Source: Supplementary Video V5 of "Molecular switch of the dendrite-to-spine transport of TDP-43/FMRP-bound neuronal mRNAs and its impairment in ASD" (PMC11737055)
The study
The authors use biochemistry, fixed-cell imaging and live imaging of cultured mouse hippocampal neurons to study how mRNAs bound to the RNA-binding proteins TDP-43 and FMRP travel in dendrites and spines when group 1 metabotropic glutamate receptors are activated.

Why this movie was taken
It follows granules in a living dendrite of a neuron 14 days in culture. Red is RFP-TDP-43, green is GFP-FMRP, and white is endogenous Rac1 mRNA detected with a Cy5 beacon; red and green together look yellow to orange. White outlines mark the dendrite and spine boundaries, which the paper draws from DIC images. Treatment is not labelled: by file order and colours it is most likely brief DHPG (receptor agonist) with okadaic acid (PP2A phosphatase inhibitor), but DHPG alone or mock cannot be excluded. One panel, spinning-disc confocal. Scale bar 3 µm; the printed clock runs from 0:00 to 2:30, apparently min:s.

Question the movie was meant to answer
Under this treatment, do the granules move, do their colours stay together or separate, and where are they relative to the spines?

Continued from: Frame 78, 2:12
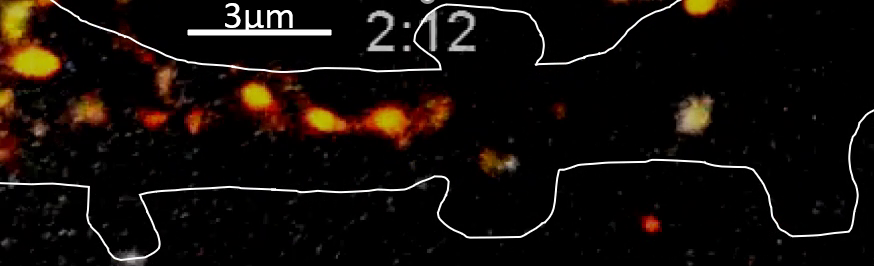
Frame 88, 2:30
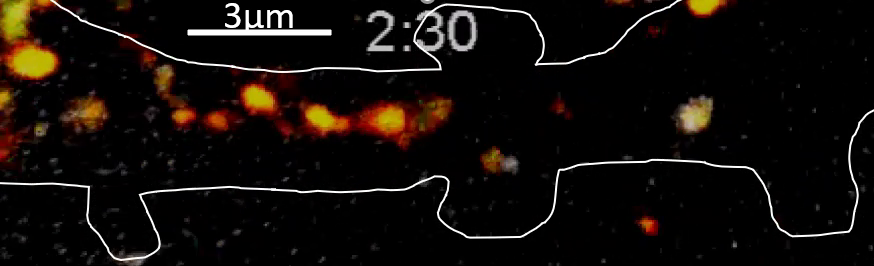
The detached TDP-43-rich lobe reverses and drifts back about 0.45 µm along the shaft toward its former partner, without rejoining it. The bead behind follows the same way by about 0.6 µm, mostly after 2:18 and fastest in the last six seconds (roughly 0.06 µm/s). For the bead this is its usual direction: since 0:27 it has covered about 3 µm, an average near 0.025 µm/s. The bright partner stays put, so this is not drift, and the two movers remain about 0.7 µm apart. Their shared direction suggests a common track or cytoskeletal pull. The lobe's reversal weakens my earlier reading of one-way transport for it and fits opposing motors or confined motion better.

Both movers keep TDP-43 and FMRP together, so nothing is parting. The upper-wall granule's tail leans toward the passing bead, perhaps a brief tether.

Rac1 mRNA still sits beside its mixed granule near the lower middle spine, though dim. The long-range granule remains stalled at the field edge. Across the recording, TDP-43 and FMRP moved together, mostly locally, with one long run and one slow, stop-and-go advance, and no granule clearly entered a spine.

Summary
In dendrites, RNA-binding proteins such as TDP-43 and FMRP package mRNAs into granules that motors can carry and tethers can hold. Here most granules stayed confined, jiggling and changing shape while sharing both proteins. The apparent shift at 0:00 moved the whole image and was not transport.

The main event began near the upper spine. From 0:36 to 0:45 one lobe of a TDP-43/FMRP complex edged away from its partner, and by 0:51 it had broken free. It then ran along the shaft at roughly 0.1–0.2 µm/s with brief slowdowns (1:12, 1:21), passed the spine and nearly stalled from about 1:30 at the field edge, some 6.5 µm from its start. One-way motion past stationary neighbours favours active transport, probably by a hindered motor, since mRNPs in hippocampal neurons can run at about 1 µm/s (PMC5783941).

A second, slower traveller crept the same way near the lower-left spine. A TDP-43-rich bead left its place after 0:27, pressed into a mixed granule (0:36–1:03), emerged on the far side by 1:06 and went on in stops and starts, about 3 µm in two minutes. In the next cluster a TDP-43-rich lobe swung out (by 1:00) and back (1:18), then detached (by 2:03) and moved toward the bead until 2:12 before reversing. Rac1 mRNA persisted beside a mixed granule and in a nearly stationary shaft granule, fading gradually in both, perhaps by beacon bleaching.

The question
Partly answered. Most granules move only locally; one runs (0:51–1:30) and one creeps (0:27–2:30). In the runner TDP-43 and FMRP stay together: TDP-43 led by about 0.1–0.15 µm during fast steps, but the offset rose and fell with speed and collapsed on stalling (1:42), so exposure delay explains it better than parting. In another recording from this study the two colours open by about a granule's width during a jump and close again at rest. No granule clearly enters a spine: the runner passes the upper spine within the shaft, and the mixed granule with adjacent Rac1 stays at the lower middle spine's base throughout. A Rac1 signal at the lower-left spine tip was present from the start, at the limit of outline accuracy. Without confirmed treatment or a control, none of this can be attributed to mGluR activation or PP2A inhibition.

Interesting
1. Clusters behave as adhering bodies. Lobes separated from bright partners at 0:51 and around 2:03, and a bead probably passed a neighbour after close contact without lasting fusion (0:36–1:06), so a cluster could act as a store that releases transportable units. Fairly confident about separation, less about the bead's identity during contact, and not about mechanism. Test with faster, simultaneous two-colour imaging, photobleaching, and microtubule or motor inhibition.

2. Rac1 mRNA sits beside, rather than throughout, the mixed granule near the lower middle spine, with centres about 0.4 µm apart and varying by less than 0.1 µm for 2.5 minutes. This could be a docked mRNA or a separate compartment sharing a tether. Fairly confident in steady proximity, not in attachment; channel offset could contribute to the gap. Test with super-resolution FISH, control beacons and actin disruption.

3. The two travellers show no obvious Rac1, whereas the Rac1-rich shaft granule does not travel. Rac1 might be held locally, perhaps for translation, while other cargo moves. Low confidence: there are two travellers, and bright protein may mask the beacon. Test by tracking many granules with a brighter Rac1 reporter and a nascent-translation reporter, with and without DHPG.

